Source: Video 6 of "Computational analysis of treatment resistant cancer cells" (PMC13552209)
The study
The author uses automated detection and tracking of growing microtubule plus tips in living cultured cells to compare microtubule dynamics between cell types, genotypes and treatments with tubulin inhibitors such as taxanes and nocodazole.

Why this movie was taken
It has no caption; the text cites it when discussing how nocodazole dose affects microtubules, apparently as a low-dose example. Cell line and exact dose are not stated (renal carcinoma RCC-4 or RPE-1 cells are possible). Single panel, one elongated cell. Grey is probably fluorescence of an EGFP-tagged end-binding protein (EB1 or EB3), which binds growing microtubule tips and forms comets. The green dots are not explained; they are probably computer-detected comet positions drawn over the raw image. Some may be false detections. The study usually took images every 0.5 s for about a minute, but timing for this movie is not given. No clock or scale bar.

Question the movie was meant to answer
How do growing microtubule tips behave, in number, distribution and movement, in a cell exposed to a low dose of nocodazole?

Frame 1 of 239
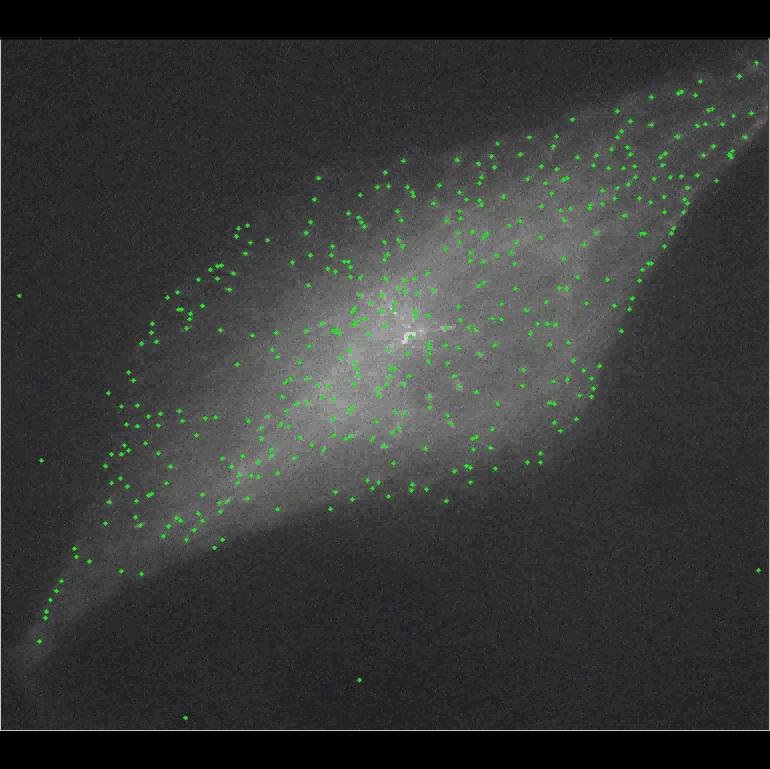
This elongated, probably interphase cell builds microtubules from tubulin dimers, usually with minus ends anchored near the centrosome and plus ends exploring toward the cortex. The tagged protein, probably EB1 or EB3, recognises the GTP-like tubulin cap of a growing end and exchanges on and off it within seconds or less, so a comet marks growth and fades when growth stops. Nocodazole binds tubulin dimers; in other cells, low doses slow growth and promote pausing or catastrophe without stripping the network, whereas high doses depolymerise most microtubules. The experiment asks which regime this cell is in.

The cell still appears to hold many growing ends: several hundred marked positions, presumably detected comets, spread from the centre into both tapering ends, along the margins and into a thin, dim lamella on one flank. That argues against complete disassembly. The brightest structure, a small irregular patch near the cell centre, is probably the centrosomal region, though an EB aggregate is possible. Comets are faint against a strong diffuse haze, consistent with a large soluble EB pool, thick cytoplasm, or caps shortened by the drug. Isolated marks outside the cell are false detections, so the count is approximate, and one frame cannot show growth or its direction.

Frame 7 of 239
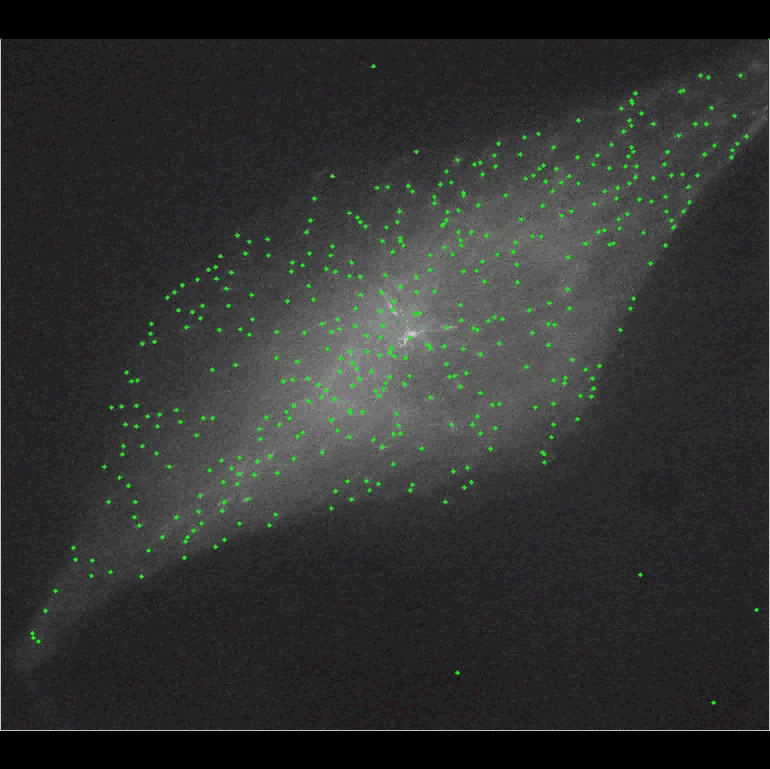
Many of this cell's microtubule plus ends are probably already growing, in small outward steps. Each image is shown for three frames, so only two new images, probably 1 s, separate this frame from the first. About half the marks sit almost where they were, but small shifts away from the cell centre are several times commoner than small shifts toward it. Tubulin joining plus ends that point to the cortex would give this bias; detector noise would not, and marks outside the cell simply change places. Slow sliding of whole microtubules is an alternative. A mark that repeats over 1 s is not necessarily an arrested end, so any slowing by nocodazole cannot be judged yet.

The central patch has a short lower arm, a row of spots on one flank and paired spots on another, all in lines leading away from it. That fits EB on microtubules extending from a centrosome better than a compact aggregate. The whole cell is slightly dimmer, but so is the background outside it, so a shared change in signal is likelier than photobleaching.

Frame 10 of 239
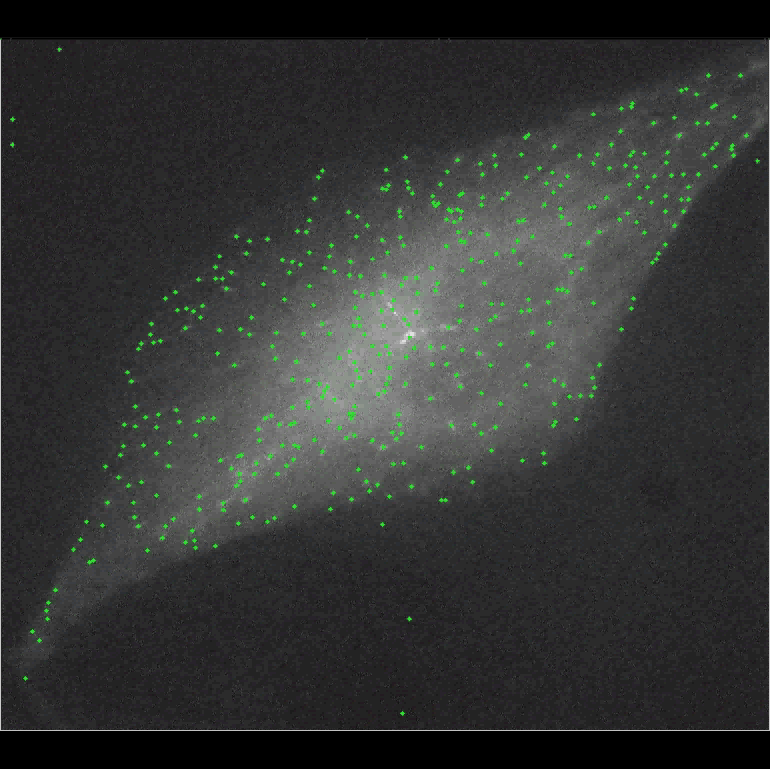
This cell's microtubule ends have had almost no time to grow: only one new image, probably 0.5 s, separates this frame from the last. More than half the marks lie almost where they were, and small outward shifts remain commoner than inward ones. The repeats are therefore compatible with slow growth as well as with pausing. In HT1080 cells, EB3 decorates a given stretch of growing microtubule for about 2 s (PMC8606533), so EB persisting over this step cannot separate a growing end from one that has just stopped. Static EB spots or edge features also remain possible for individual marks.

The central patch, its side spots and its lower arm keep their arrangement, as expected over so short a time whether they are centrosomal microtubules or an aggregate. The cell and its surroundings both brighten again, so the dimming at frame 7 did not mean that EB had been lost.

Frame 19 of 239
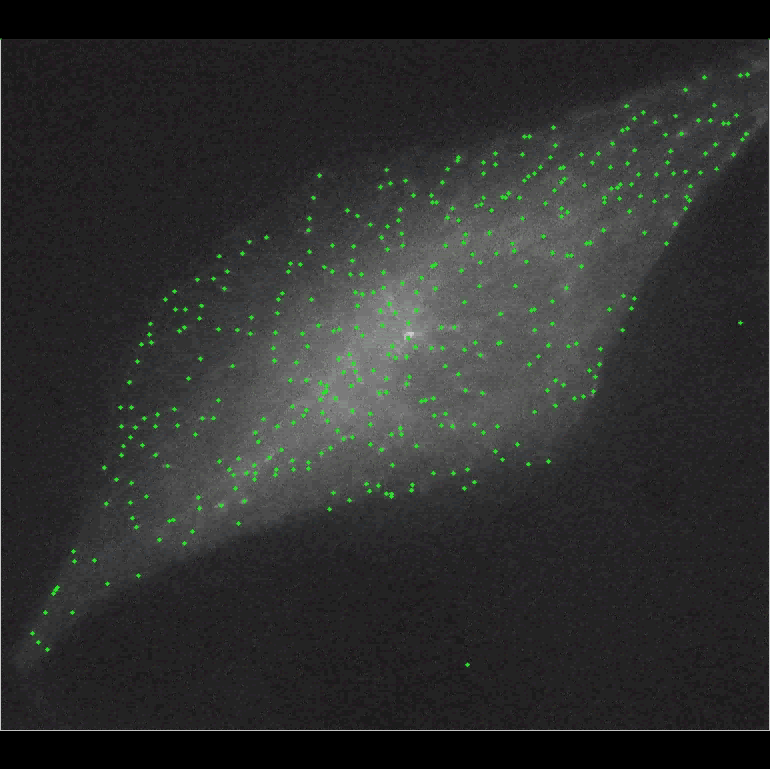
The cell's microtubule plus ends probably keep growing outward over these three new images, about 1.5 s. Marks in the body and in the flank lamella are displaced away from the cell centre several times more often than toward it, while the rest still overlap their earlier places. The row of spots on one flank of the core also edges outward. The core itself stays fixed, so whole-cell drift cannot explain this. Each step is small, which nocodazole-limited tubulin addition could cause, but without a scale or an untreated cell that is a guess.

Near the cell centre, the bright patch looks reduced to a compact core: its lower arm is faint and its paired side spots are nearly lost. EB could have left short microtubules around the centrosome, or they could have moved out of focus. The whole cell and its background dim together, so this single image does not establish that central microtubules depolymerised.

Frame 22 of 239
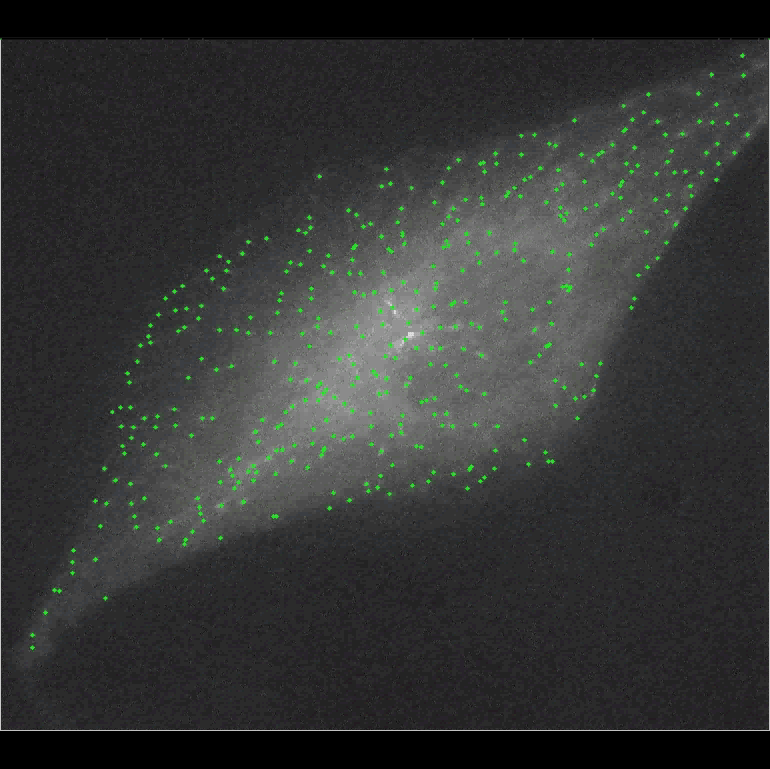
The cell's centrosomal region again shows EB beside its bright core. The lower arm and the paired side spots reappear close to where they were before frame 19. This frame is the very next image, probably 0.5 s later. New microtubules nucleated at the centrosome would not be expected to restore nearly the same pattern so fast. More likely, these structures persisted and were briefly defocused or too dim to see. The whole field brightens too, so frame 19 is poor evidence that EB left central microtubules.

One image step is too short to resolve growth, so marks that repeat along the flank lamella and lower margin say little about pausing. Along the far side of the upper taper, new marks join persistent ones in a chain that follows the cell edge. Microtubules bundled along the cortex could present ends there, but edge-hugging rows also raise the suspicion that some detections report the boundary rather than plus ends.

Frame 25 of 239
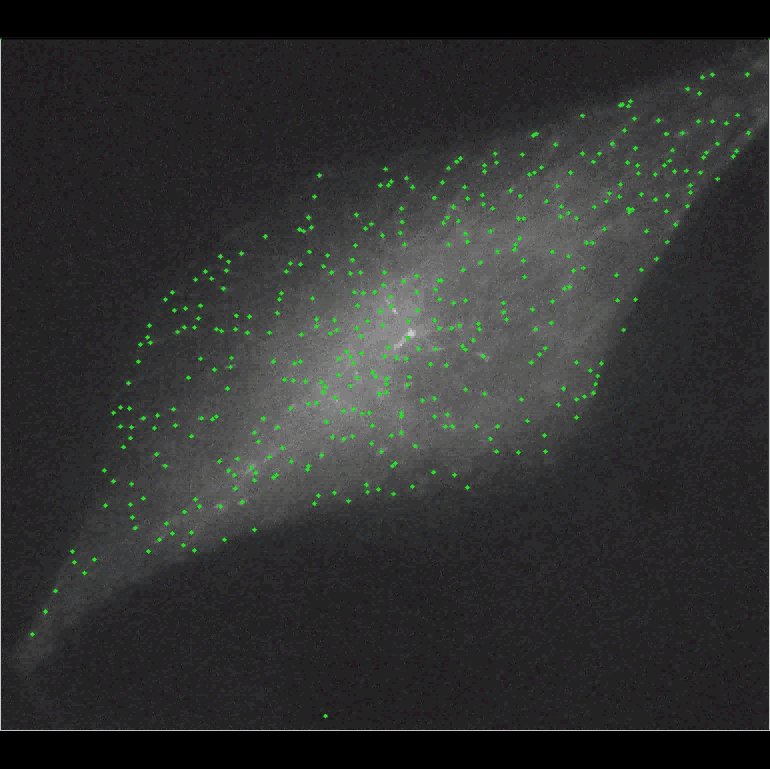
The cell's central EB-bearing structures persist over this single new image, probably 0.5 s, which is too short to show growth directly. The core, its paired side spots and the lower arm all keep their arrangement, supporting the reading that they never disassembled at frame 19. Compared with the first frames, however, the paired spots lie slightly farther from the core, as expected of EB on plus ends extending from the centrosome. A short oblique streak, on another side of the core, points away from it. It has the elongated form of a comet on a growing end, and its lack of visible movement over one image is no evidence of arrest.

At the periphery, many flank-lamella marks repeat, while the chain along the upper taper and the lower-margin row lose several members. Catastrophe could remove EB from those ends, but threshold crossing by weak signals is as likely, so these losses cannot be read as microtubule shrinkage.

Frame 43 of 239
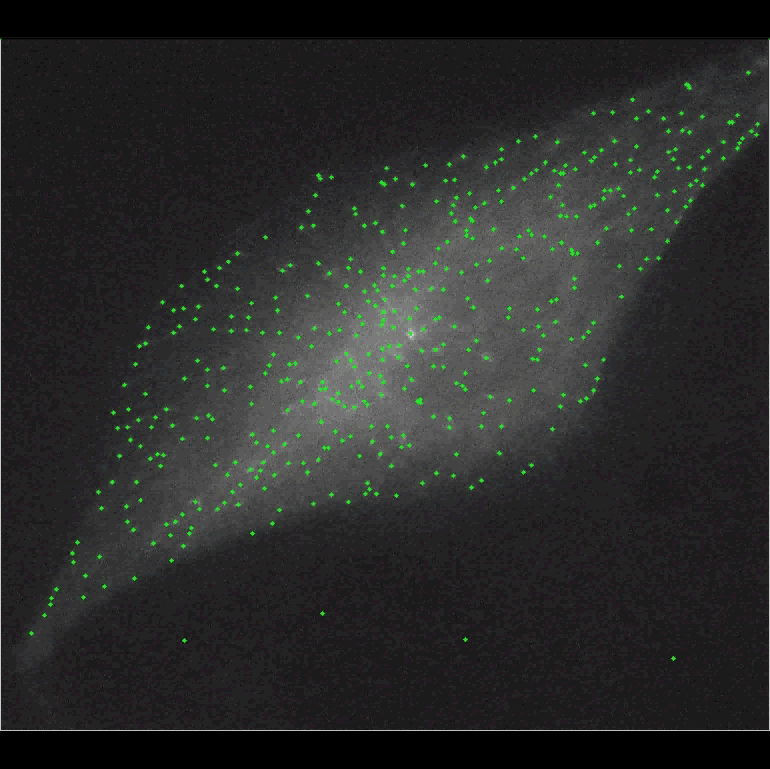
Near the cell centre, several EB-bearing microtubule ends advance away from the presumed centrosome over six new images, about 3 s. The oblique streak moves outward along its own axis by roughly a third of its length. That fits a plus end adding tubulin and is harder to reconcile with EB fixed on stable lattice. The paired side spots also creep outward and then fade, and EB in the lower arm shifts away from the core as a faint spot, leaving a compact core. EB loss after growth stops could explain the fading, although focus could too.

In the flank lamella, about two-fifths of the marks are matched by marks displaced toward the edge and almost none by marks displaced inward; a weaker outward bias holds across the cell. Hundreds of microtubule ends therefore probably grow slowly and in parallel. Marks at the opposite corner show no clear advance, and some there may be edge features. The cell shows no wholesale loss of EB sites, so complete disassembly by nocodazole remains unlikely.

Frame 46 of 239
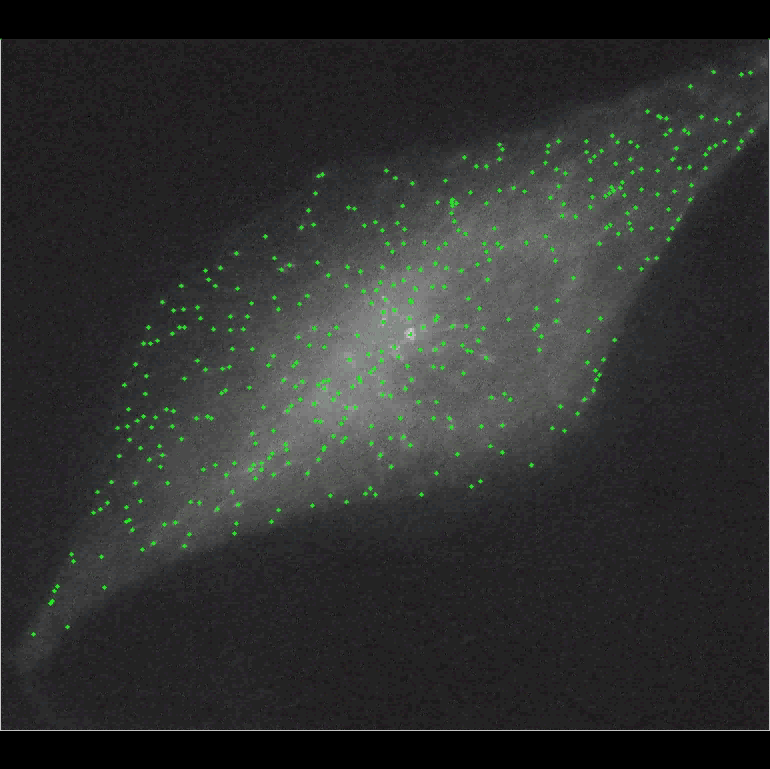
The cell's microtubule ends show no resolvable growth over this single new image, probably 0.5 s, as expected at the slow pace seen so far. Repeated marks along the flank lamella, the opposite corner and the lower margin therefore do not indicate arrest.

Near the cell centre, the presumed centrosomal core is larger and brighter again, and small spots beside it are easier to see, although the lower arm is not distinct. EB rebinding could brighten the core, but the haze and the background outside the cell brighten too, so focus or exposure probably contributes. Part of the core's apparent shrinkage by frame 43 was therefore probably flicker. The oblique streak holds the position it had just reached.

The thick body carries somewhat fewer marks, but the false marks outside the cell vanish as well, so detection changes could explain the drop without catastrophe.

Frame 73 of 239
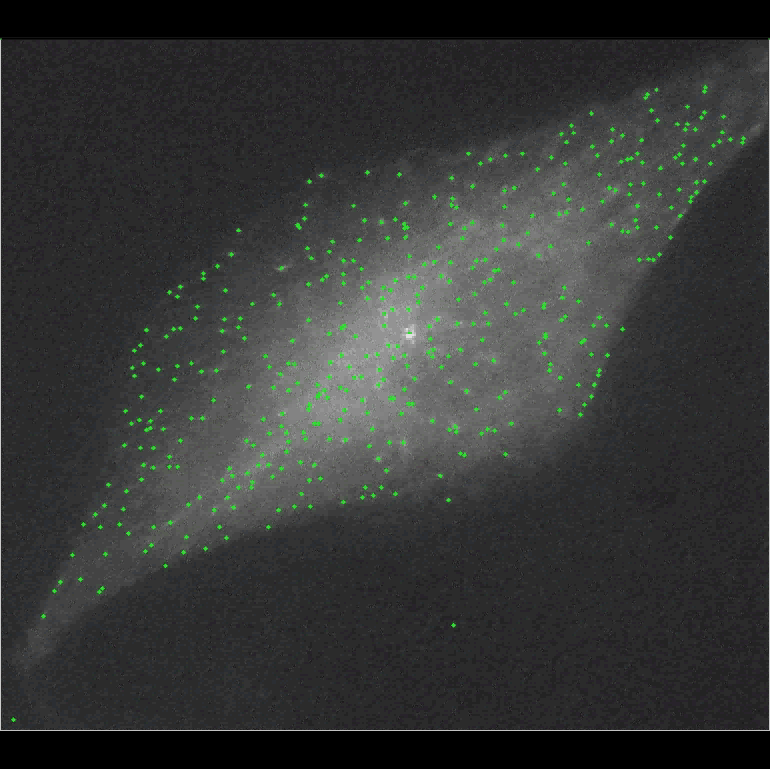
Many of the cell's microtubule plus ends grow slowly outward over nine new images, about 4.5 s. Few marks repeat in place; across the cell, marks displaced outward are about four times commoner than marks displaced inward. Inside the flank lamella, a short streak gains EB until about frame 61 and advances toward the margin by roughly a third of its length. The oblique streak near the core advances by a similar amount. Such directed movement fits tubulin addition better than EB fixed on lattice.

One end behaves differently. The row of EB spots on the core's flank, which moved outward early in the movie, no longer advances yet remains visible. A paused end should shed EB within a few seconds, so a very slowly renewed cap or EB on lattice could explain it. Nocodazole may favour such stalls, but that is not shown here.

The presumed centrosomal core brightens and regains short projections as the background brightens, so this is not evidence of new nucleation. Detections rise and fall without a sustained loss.

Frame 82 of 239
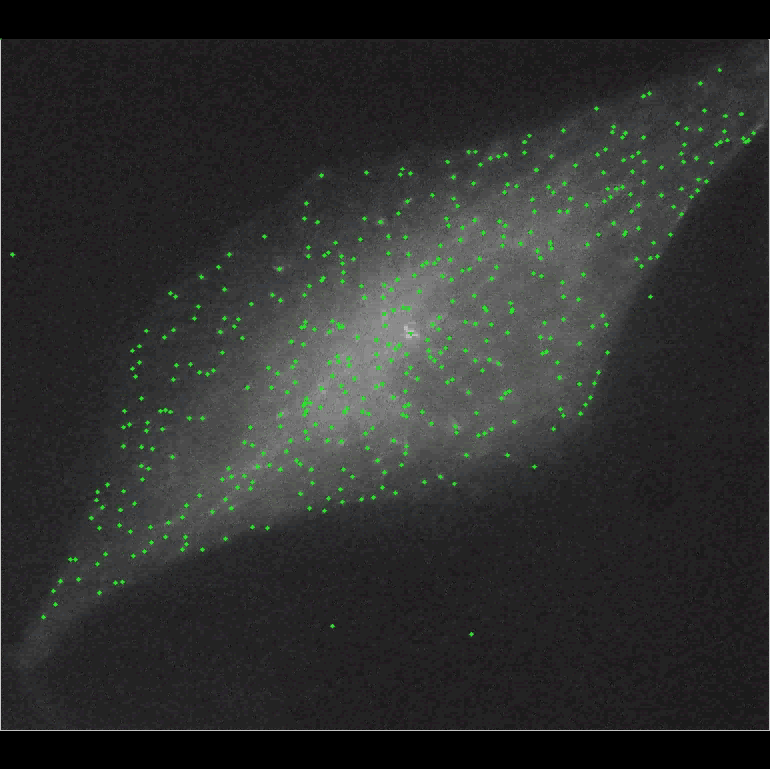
The cell's microtubule ends continue to edge outward over three new images, about 1.5 s, though each moves very little. Across the cell, outward shifts of marks are about three times commoner than inward ones. A short streak in the body, between the presumed centrosome and the opposite corner, creeps away from the core with its mark. The lamella streak also edges toward the margin, so it is not a fixed reference; the core is. Ends still adding tubulin slowly would look like this, while sliding of whole microtubules remains possible.

A faint streak becomes visible beside the core on the side of the upper taper. It could be a microtubule newly growing out of the centrosomal region, or one coming into focus.

The core becomes dimmer and more open, yet the background darkens too and a mark covers its middle, so loss of centrosomal microtubules cannot be inferred. Numerous detections persist throughout the cell, without signs of network collapse.

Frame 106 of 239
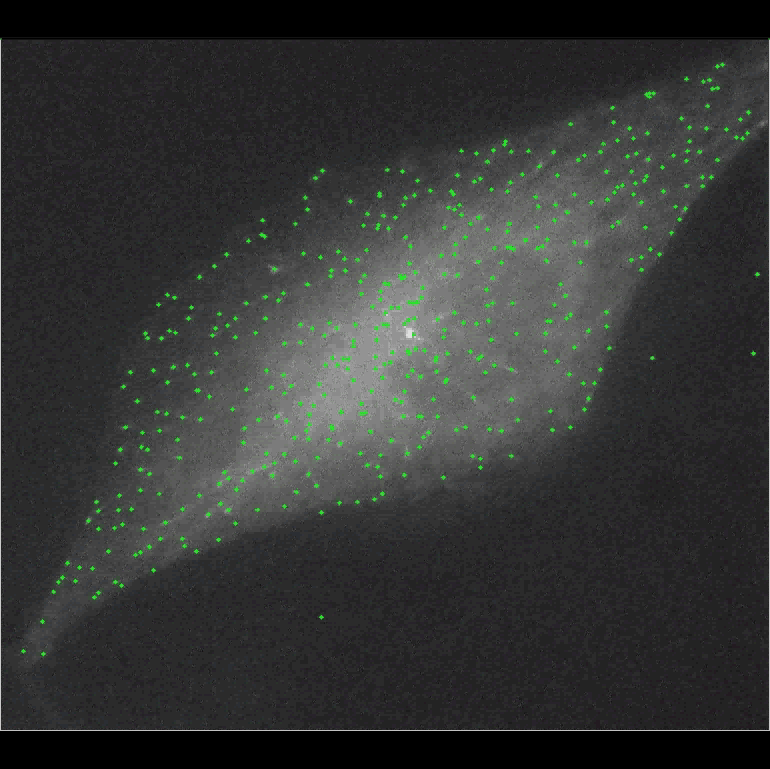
Several of the cell's EB-bearing ends visibly advance over eight new images, about 4 s, as expected of plus ends that are still adding tubulin. In the body, a streak on the side of the core facing the opposite corner moves outward along its own axis by most of its length. The lamella streak edges farther toward the margin. Beside the core, the streak pointing into the upper taper brightens and moves outward by about a quarter of its length. These are not isolated cases: in the lamella about two-fifths of the marks have a counterpart displaced toward the edge and almost none have one displaced inward. The core stays in place, so whole-cell drift cannot explain this. Microtubule sliding still could for single streaks, and without a scale their speed cannot be compared with untreated growth.

The presumed centrosome shows short projections, then ends as a bright, compact core, within its earlier fluctuations. Widespread detections and faint streaks along the cell's long axis still argue against network collapse.

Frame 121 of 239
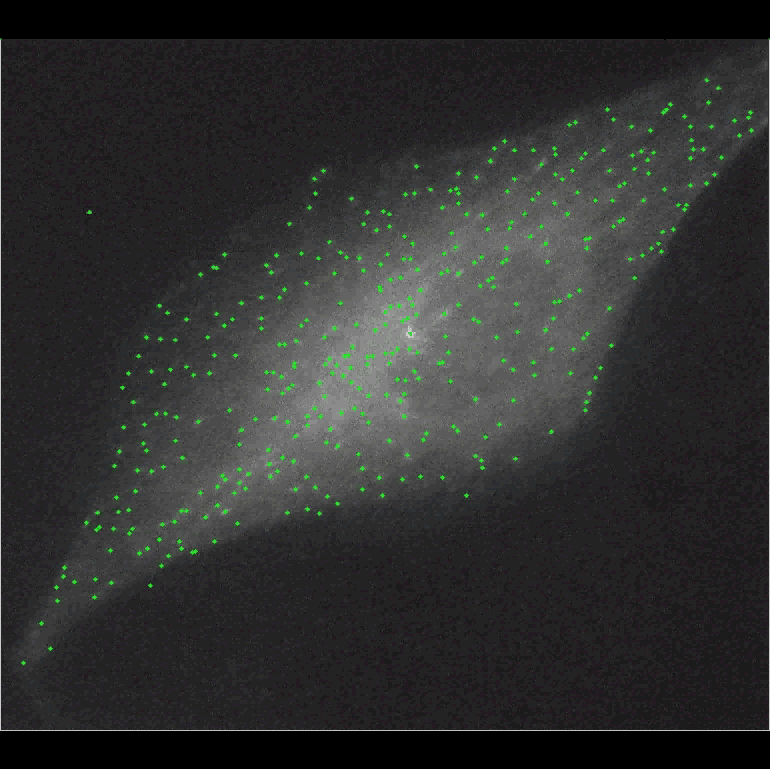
At least one of the cell's advancing plus ends probably stops growing or loses most of its EB while others continue. Over five new images, about 2.5 s, the body streak facing the opposite corner becomes faint and is no longer distinct. Loss of the GTP-like cap would release EB within seconds, so pausing or catastrophe after slow growth fits, and nocodazole could favour both. Defocus could also hide it, and shrinking polymer is not visible, so catastrophe is unproven. The lamella streak dims and advances only slightly, but a faint remnant stays at its tip, so its growth may not have ended.

Beside the core, the streak pointing toward the upper taper brightens and edges outward again, continuing the direction it has held since it appeared. That makes a slowly growing end likelier than flicker.

Across the cell, marks displaced outward are several times commoner than those displaced inward. Individual ends appear to lose EB while growth persists cell-wide, which does not suggest network collapse.

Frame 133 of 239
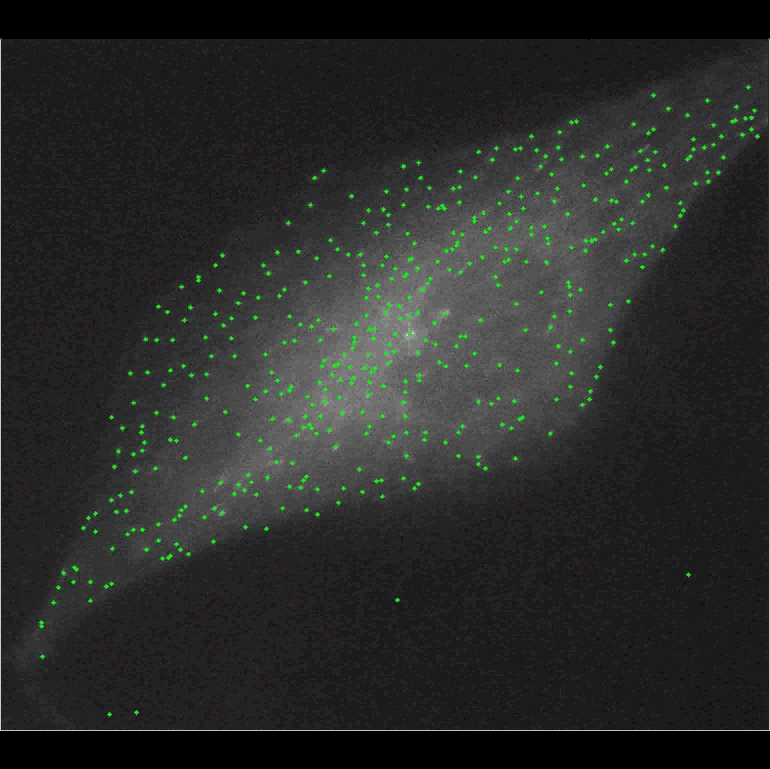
The cell's microtubule ends take another small outward step over four new images, about 2 s. In the flank lamella, more than half the marks are matched by marks slightly nearer the edge and hardly any by marks nearer the centre, which fits slow tubulin addition at many plus ends. The oblique streak beside the core, pointing toward the upper taper, barely moves in this short time and ends as a compact bright spot. It now lies about half its length farther out than at frame 82, so it is a slow end rather than one held at a fixed place. Brief pausing within that advance is possible.

The presumed centrosomal core varies in shape without a lasting trend, so it gives no evidence of new nucleation or loss. Marks at the opposite corner mostly repeat without outward movement, so some may be static EB or cell-edge features. Abundant detections in the body still argue against network collapse.

